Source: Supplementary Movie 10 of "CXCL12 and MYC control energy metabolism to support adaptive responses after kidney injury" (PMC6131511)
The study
The authors use a laser to injure the embryonic kidney tubule (pronephros) of living zebrafish embryos, film the response, and test the roles of chemokine signalling, Myc and energy metabolism. They also film the posterior lateral line primordium (pLLP), a cell cluster that migrates collectively as the lateral line sensory system develops, to compare cell movements and test glycolysis inhibitors.

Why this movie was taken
It illustrates how pLLP migration speed was measured. Green is probably membrane GFP from the cldnb:lynGFP line used elsewhere in the paper; the line, embryo age and treatment (control or inhibitor) are not stated for this movie. The white box and grid, red sphere and thin line are software overlays, probably from Imaris; the sphere appears to mark the tracked point and the line its track, coloured by time (blue early, red late). Single panel, cranial side left. 15 frames, about 8 min apart judging from the printed clock, which runs from 0 to about 1 h 52 min. Scale bar 10 µm.

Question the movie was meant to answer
How does the position of the primordium change over time, and at what speed?

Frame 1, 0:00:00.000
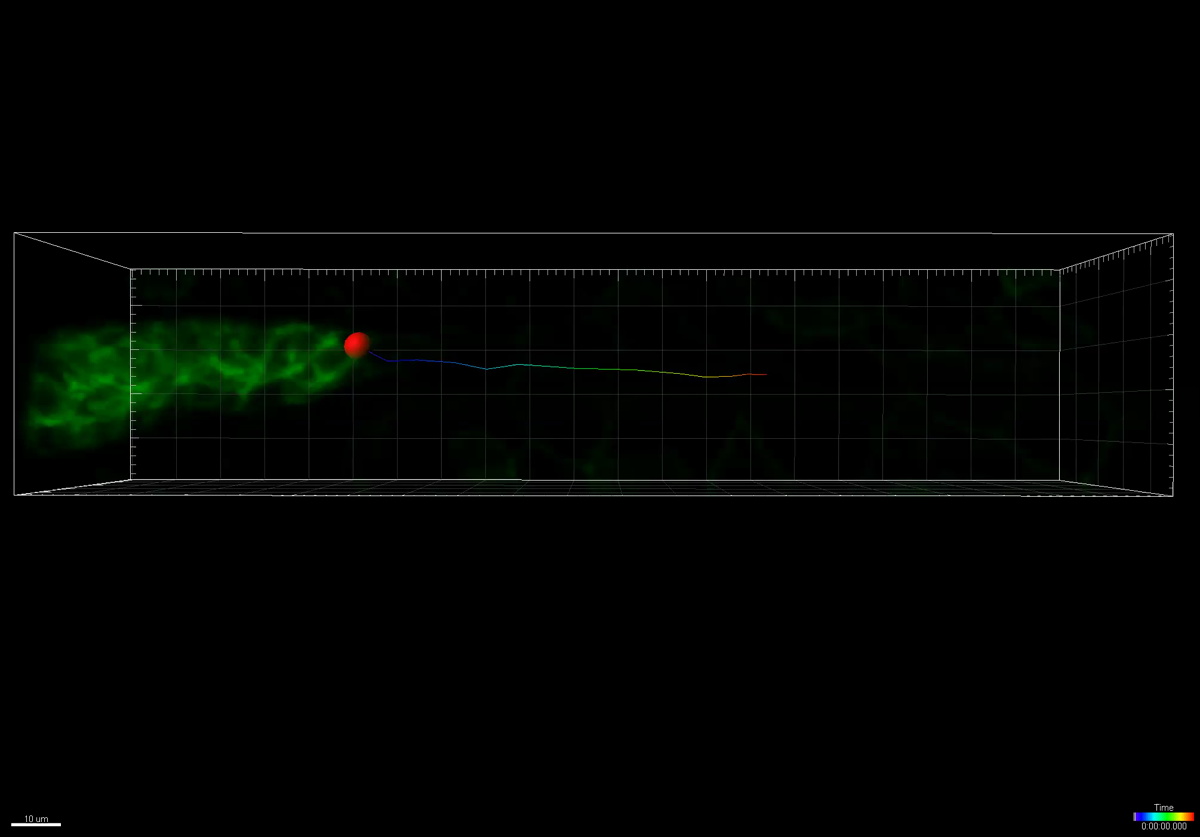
The posterior lateral line primordium is a cohesive cluster of epithelial cells, known to travel tailward beneath the skin and deposit groups of cells that become sensory organs (neuromasts). Other zebrafish work shows that Cxcl12a, laid down along the horizontal myoseptum, guides it. Leading cells sense this chemokine through Cxcr4b, while Cxcr7b (Ackr3b) in trailing cells removes it, so the cluster generates its own gradient (PMC12190344). Cadherin adhesion and actomyosin transmit traction between cells, and Fgf signalling organises the trailing cells into rosettes, the future neuromasts. Crawling costs ATP, which is why the study tests glycolysis inhibitors here; this embryo's treatment is not stated, so this movie alone cannot show what glycolysis contributes.

At the start, about 65 µm of the primordium is in view, an elongated collective whose probable membrane GFP outlines tightly packed cells with no obvious gaps. Its rear ends at the edge of the imaged volume, so trailing cells probably continue out of view. Its caudal tip tapers and carries the tracking marker, and the tissue ahead is nearly unlabelled, so this tip is the front. Brighter spots where membranes converge could be rosette centres, but overlapping membranes in the projection would look similar. One frame cannot show motion, but the precomputed track predicts a nearly straight caudal advance of roughly 80 µm in under two hours, about 45 µm/h, allowing for perspective.

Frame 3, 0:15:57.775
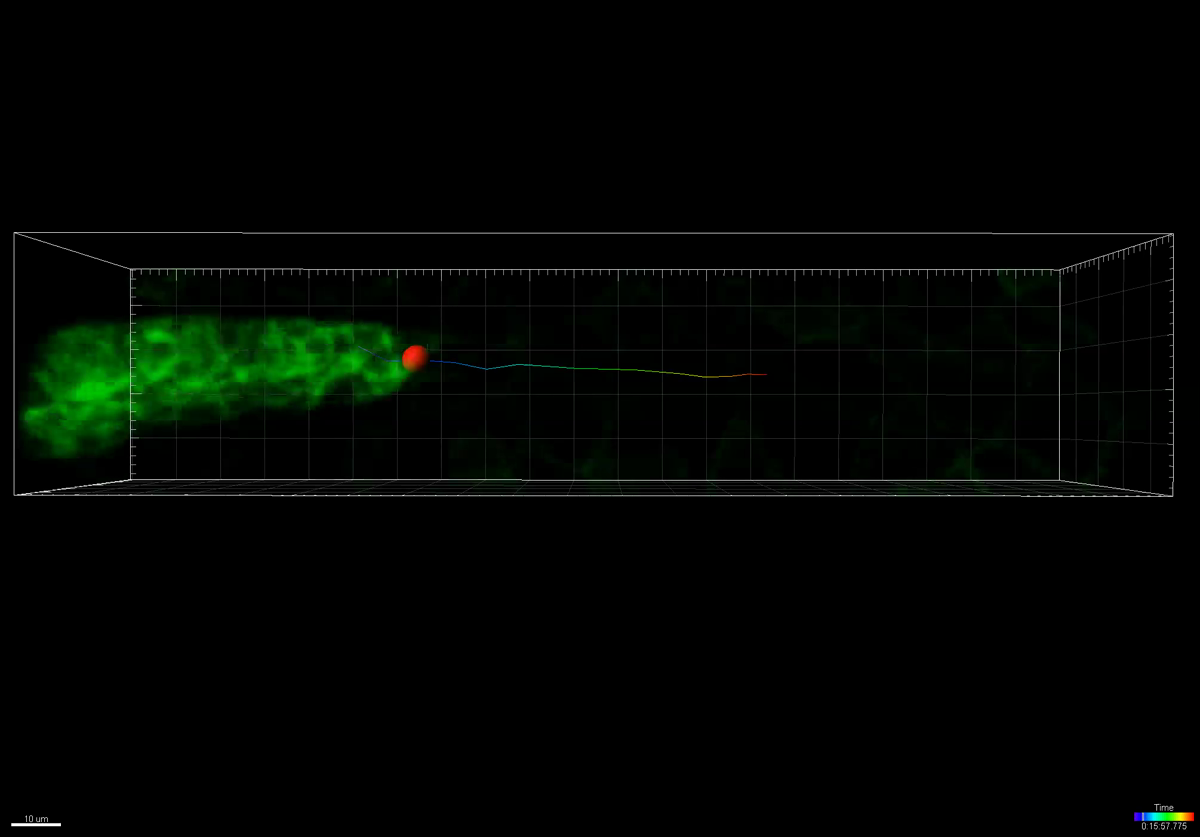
The primordium advances tailward as a coherent tissue. The tip gains about 12 µm in 16 min, in two nearly equal steps, or roughly 45 µm/h, matching the rate predicted from the track, and the cells behind it shift by a similar distance. Such even progress fits sustained traction along a Cxcl12a gradient, but neither chemokine nor protrusions are visible here. The movie also cannot show which cells supply the force. Leader cells are the classic candidates, yet traction measurements in this tissue place the highest stresses in its middle and rear (discussed in PMC13286361). The front keeps close cell contacts and becomes blunter as it moves, probably because leading cells rearrange and change shape. A small sideways shift in the first step could equally reflect where the marker was placed.

The rear boundary stays put while the front moves on. Because the tissue between them moves with the front, the imaging volume probably cuts the cluster off while more trailing cells enter view. A membrane-rich spot becomes prominent near that end by 0:08 and shifts about 3 µm tailward by 0:16, perhaps a rosette centre, though membrane overlap or depth could explain it. The whole cluster looks brighter too, so the spot's brightness alone is weak evidence.

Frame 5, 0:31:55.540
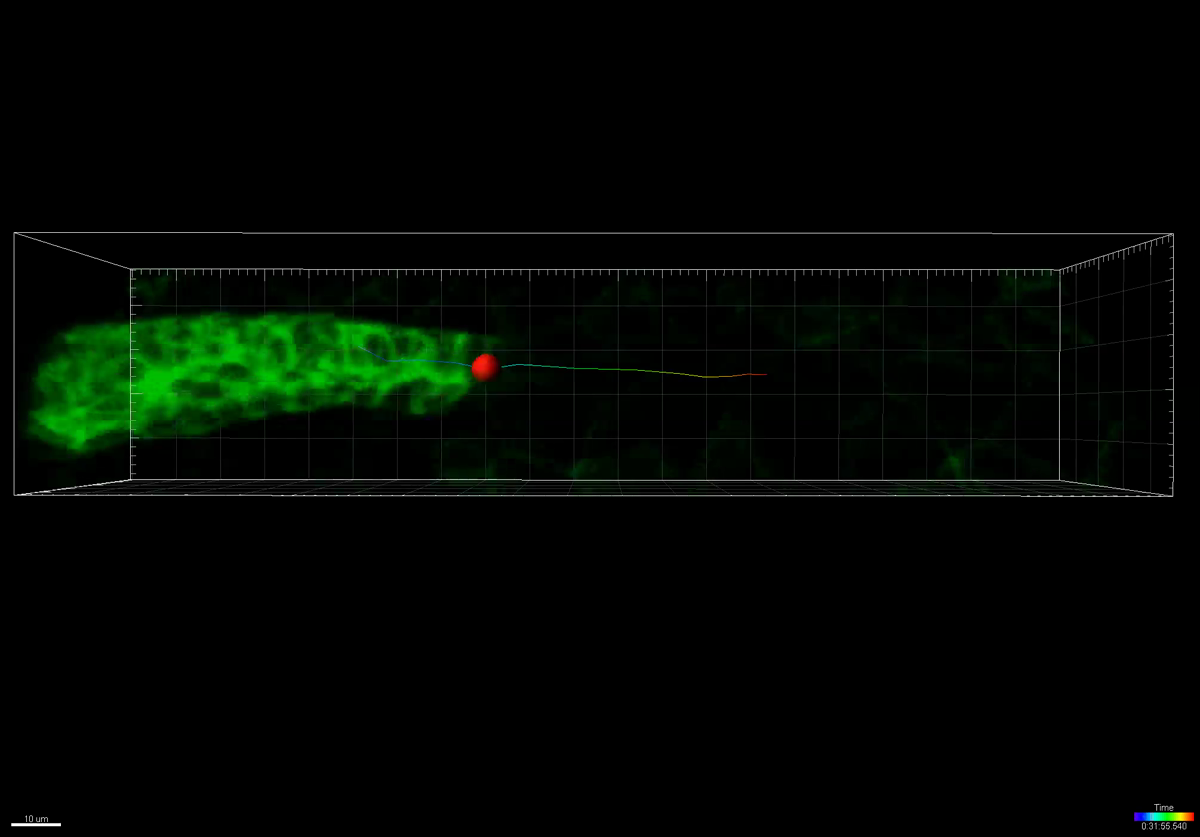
The primordium keeps moving tailward without a pause. The front gains about 14 µm in 16 min, roughly 7–8 µm and then 6 µm, or about 50 µm/h. This is slightly faster than before, but the difference is within what placing one marker by eye on a changing tip could produce, so it is not evidence of acceleration. Ongoing chemokine sensing and traction would explain the nearly straight path, although a permissive track under the skin could also help keep it straight.

The body travels with its front: the membrane-rich spot first seen near the rear has moved about 12 µm tailward, and the cell pattern between it and the tip shifts about as far. A stationary rear edge alone could mean stretching, but this shared movement points to a cluster cropped by the imaging volume. The spot could be the centre of a future neuromast carried along with its cells.

Cells behind the tip stay packed, and their probable membrane GFP now outlines individual cells around dark interiors, including a short row near the upper margin. Focus or depth could explain the clearer outlines, so they do not show that a rosette is forming. The front is uneven, with a small lobe on its lower side, suggesting leading cells advance by different amounts while remaining attached.

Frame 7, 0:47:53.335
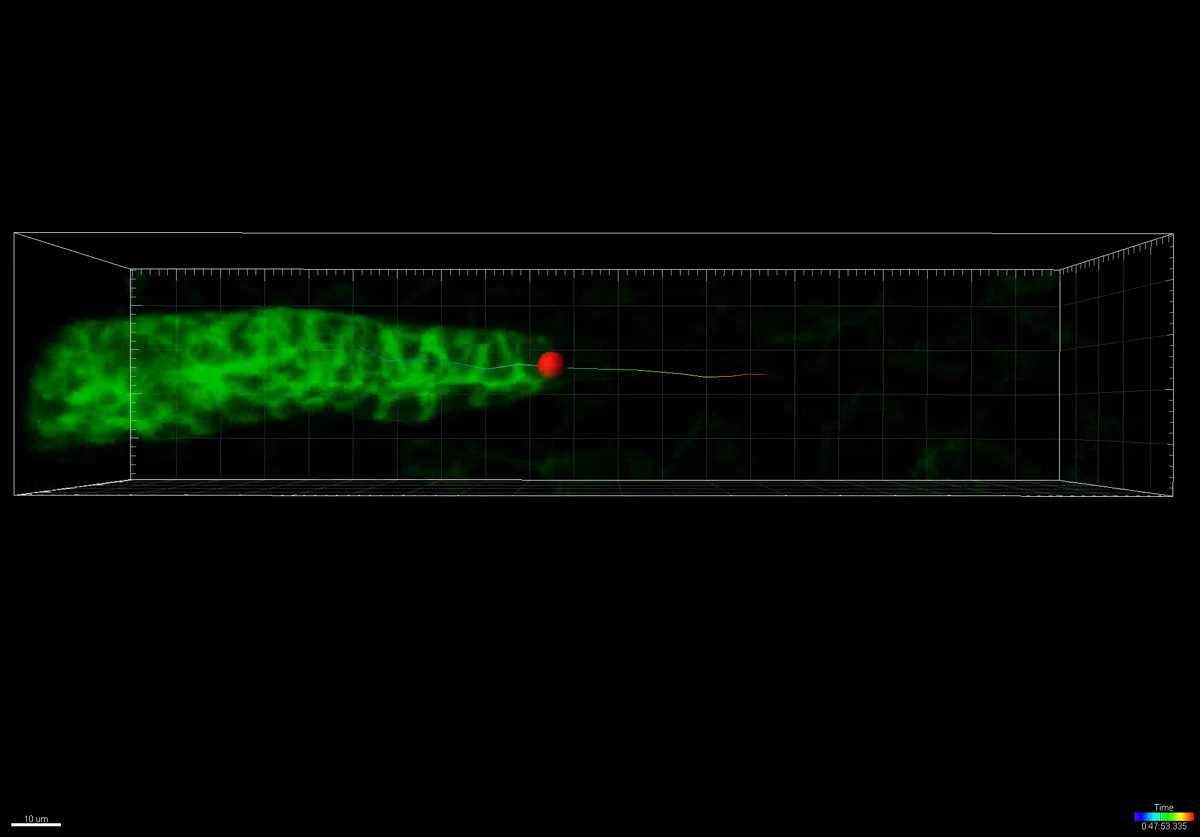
The primordium keeps migrating tailward at an almost unchanged rate. Its front gains about 13 µm in 16 min, in steps of roughly 6 and 7 µm, or close to 50 µm/h, which brings the mean since the start to about 48 µm/h. The tissue behind gains slightly less, about 10 µm, including the membrane-rich spot that came from the rear. Steady traction along a stable guidance cue would explain this, but speed alone cannot separate chemokine sensing from substrate guidance, or show what fuels the movement.

The leading tissue remodels while staying cohesive. Its tip, blunter earlier, tapers again, and the lower bulge now sits well behind it. An extending tip would account for the extra 2–3 µm at the front. The lower cells may be lagging while neighbours slide forward, or different cells may form the bulge now; individual cells cannot be followed confidently across 8 min steps. Behind the tip, cells lie on either side of a continuous membrane-rich line, probably shared contacts through which force could be transmitted in either direction. No cell detaches, and no clear rosette or deposited cluster appears in view.

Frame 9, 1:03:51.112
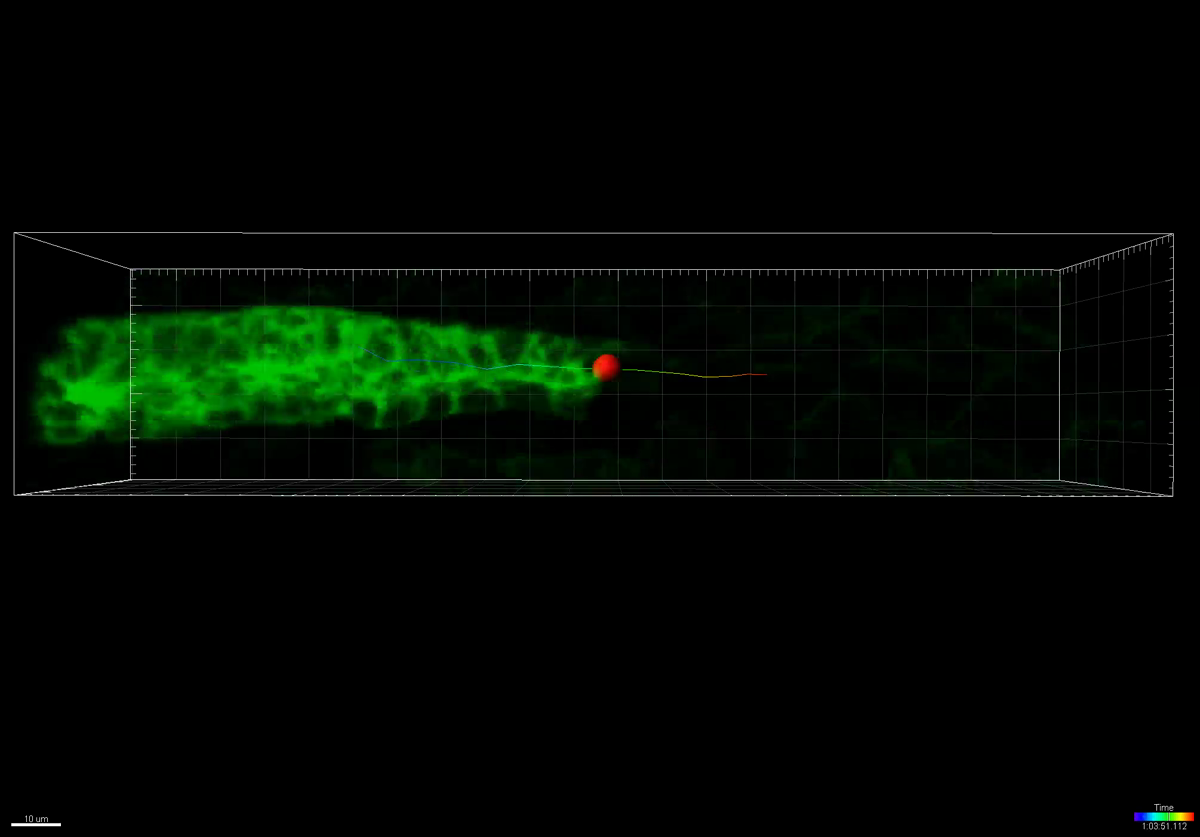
The primordium moves on as one collective, with no lasting change of pace. The front gains about 11 µm in 16 min, in steps of roughly 5 and 6 µm, or about 43 µm/h. This is marginally slower than before but within marker-placement error, and the mean since the start stays near 47 µm/h.

The body travels with its front: the membrane-rich spot that began near the rear now lies midway along the visible cluster and has moved about 11 µm in this interval, so the front is not simply stretching away. Behind it, another bright focus has become prominent at the rear edge of the view. Ringed by dark cell interiors, it could be a rosette, though overlapping membranes remain possible. Its appearance at the cropped edge fits trailing tissue moving into view better than a structure arising on the spot.

At the front, the central line of cell contacts persists while a dim lobe appears beneath the tip, so leading cells are still rearranging while attached. Faint signal just ahead of the upper edge could be a protrusion or membrane in the overlying skin. No cells separate from the cluster.

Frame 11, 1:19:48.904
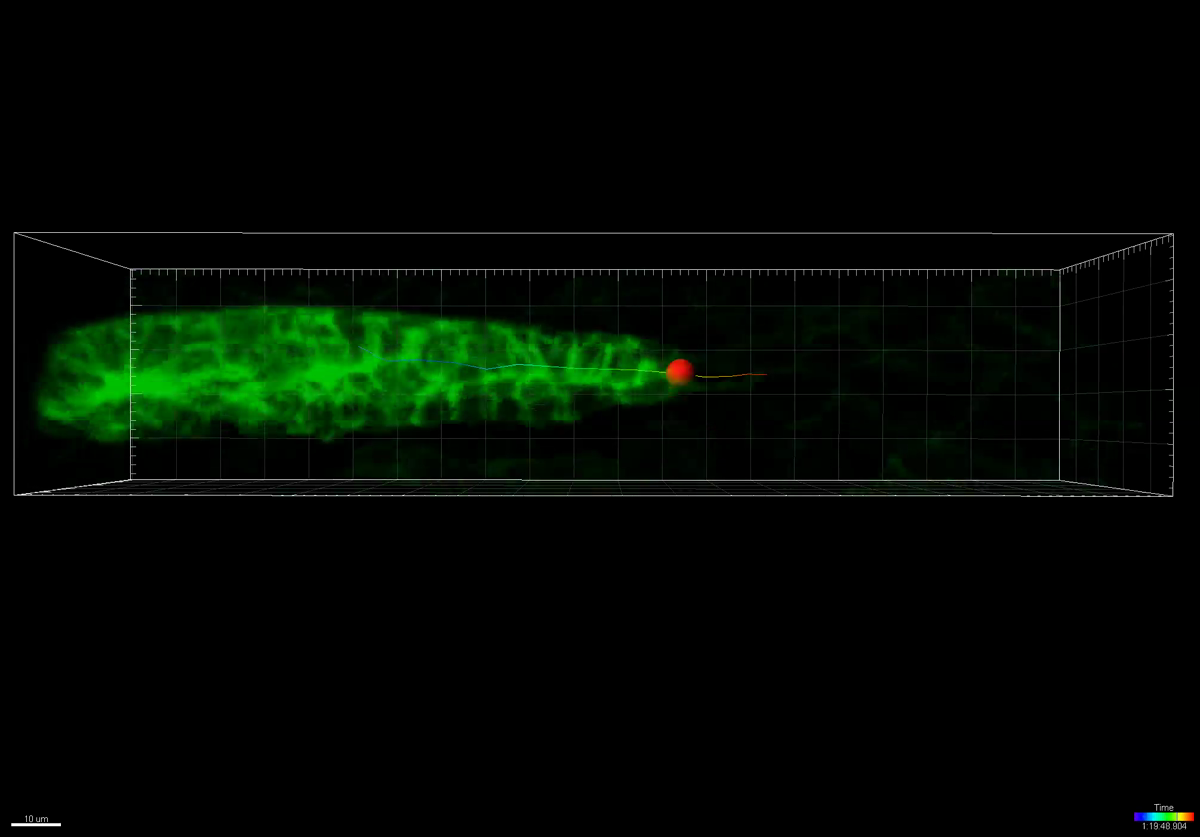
The primordium keeps migrating tailward as one collective, with its longest advance per interval so far. The front gains about 15 µm in 16 min, or roughly 56 µm/h, in steps of about 6 and then 9 µm, lifting the mean to about 49 µm/h. The body does not share the long second step: its cell pattern moves about 6–7 µm in each step, near 13 µm in all. The sharpening tip, with the marker placed on its point, therefore probably accounts for the apparent surge, and the collective itself is at most slightly faster than before.

The membrane-rich focus midway along the cluster moves about 12 µm tailward. The rear one also moves in from the cropped edge, while the visible rear edge stays nearly put, strengthening the view that the imaging volume crops the cluster. The rear focus is drawn out along the migration axis. Strands of membrane begin to fan out from it, as expected of a rosette, although overlap remains possible.

Behind the tip, cells on one flank look narrow and closely stacked, while rounder cells line the other. The leading cells probably funnel into the narrow front without losing contact.

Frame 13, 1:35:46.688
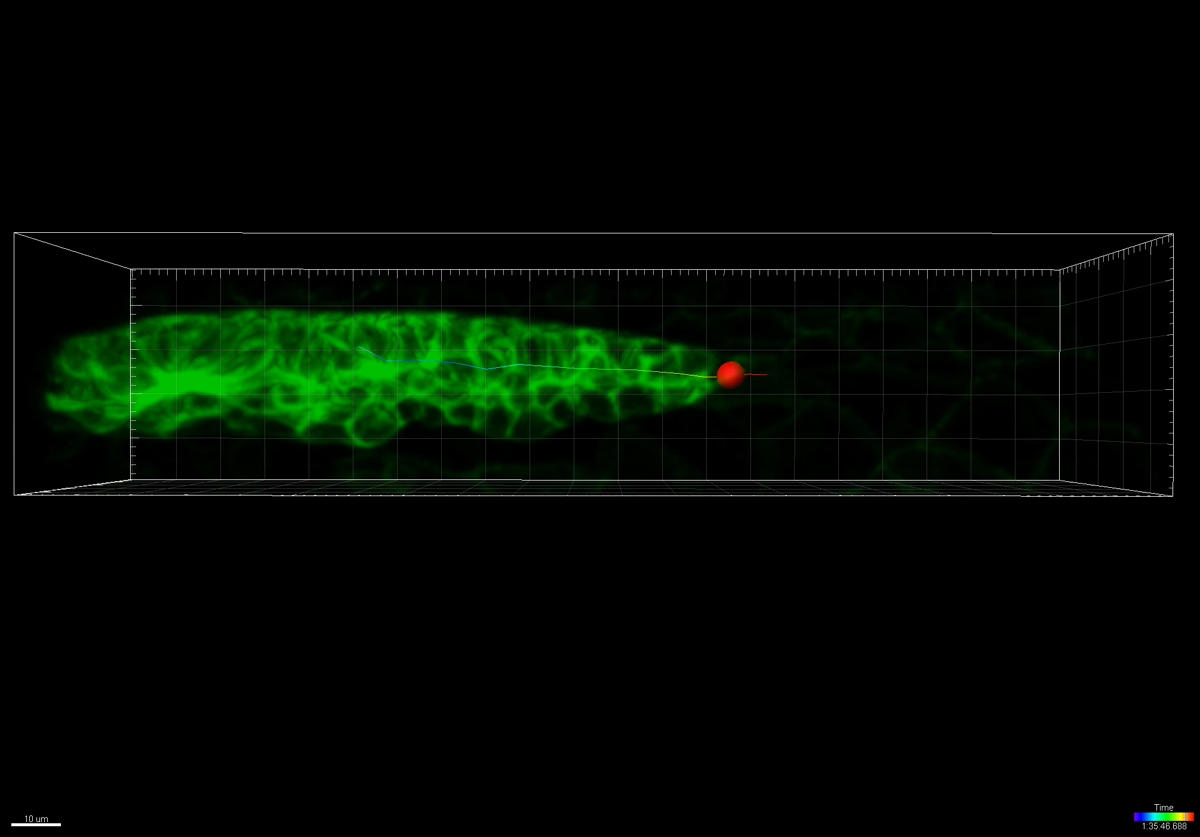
The primordium keeps moving tailward, but its front gains only about 10 µm in 16 min, in two steps of roughly 5 µm. That is about 38 µm/h, the slowest interval so far, and lowers the mean to about 47 µm/h. The body slows with it: the cell pattern along the whole visible cluster, including both membrane-rich foci, also moves about 10 µm, down from about 13 µm. So this is probably a modest real slowing of the collective rather than marker placement alone. Uneven traction could produce it, and nothing here points to lost guidance or energy.

Membranes now visibly arc in toward the rear focus, as expected of apically constricted cells in a rosette, although overlap still cannot be excluded.

Rounded cells line the lower flank, and a ring-shaped cell nearer the front could be rounding up to divide, though no division is seen. Large, faint polygonal outlines ahead are probably skin cells. They sharpen along with the primordium, so the clearer borders probably reflect image rendering or focus, not new membrane.

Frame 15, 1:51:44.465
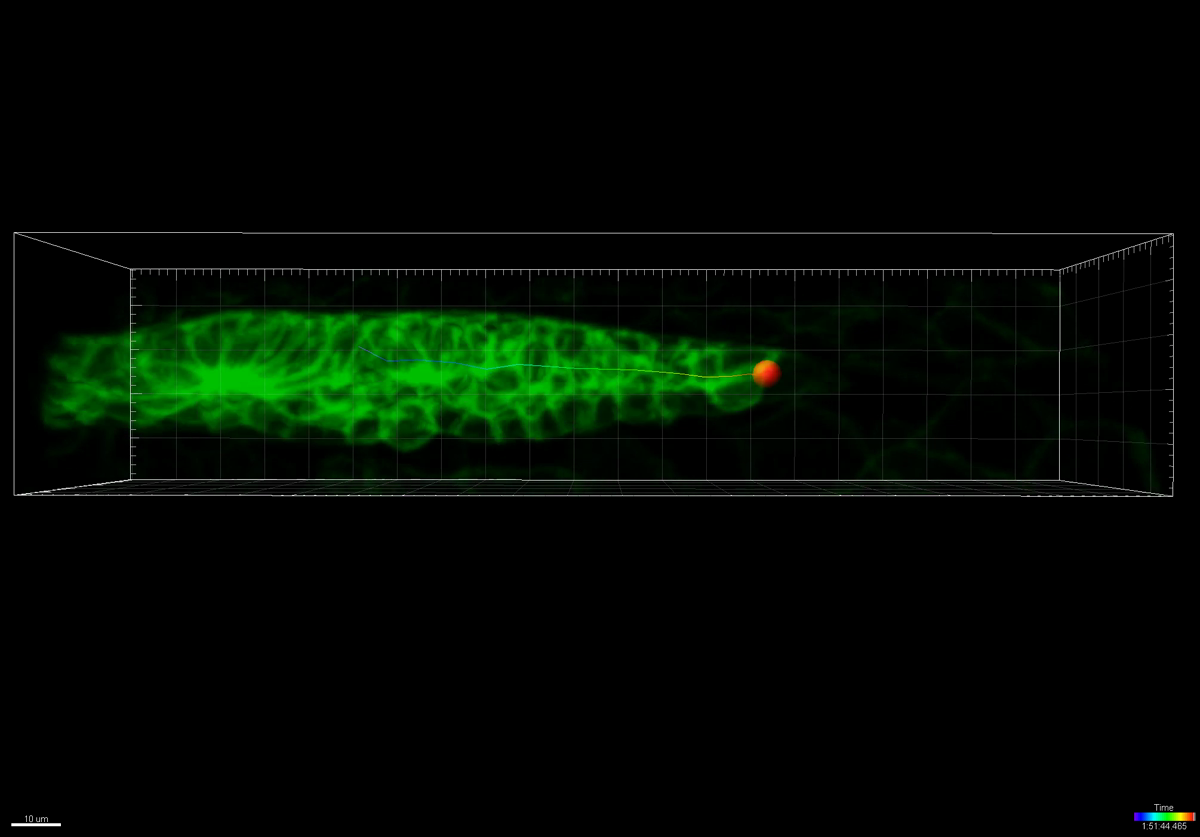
The primordium keeps migrating, but its measured front gains only about 7 µm in 16 min, in steps of roughly 3 and 4 µm. That is about 27 µm/h, the slowest interval yet. The body moves further, about 9 µm or 35 µm/h, with the rear membrane-rich focus keeping pace. The marker therefore understates the advance, because the tip remodels into a rounded lower lobe and a faint upper extension reaching past it. Still, the body's own rate is slightly below that of the previous interval and about a fifth below its earlier mean, so a mild late slowing is probably real. Nothing here reveals a cause such as lost guidance or energy. Overall the front covers about 82 µm in 1 h 52 min, a mean near 44 µm/h.

Narrow cells now converge on the rear focus more clearly, especially from the upper flank, strongly suggesting a rosette with apically constricted cells. The tissue narrows behind this focus, perhaps a boundary with an older group, but remains continuous; no neuromast deposition is seen. The ring-shaped cell is no longer distinct, leaving its possible division unresolved.

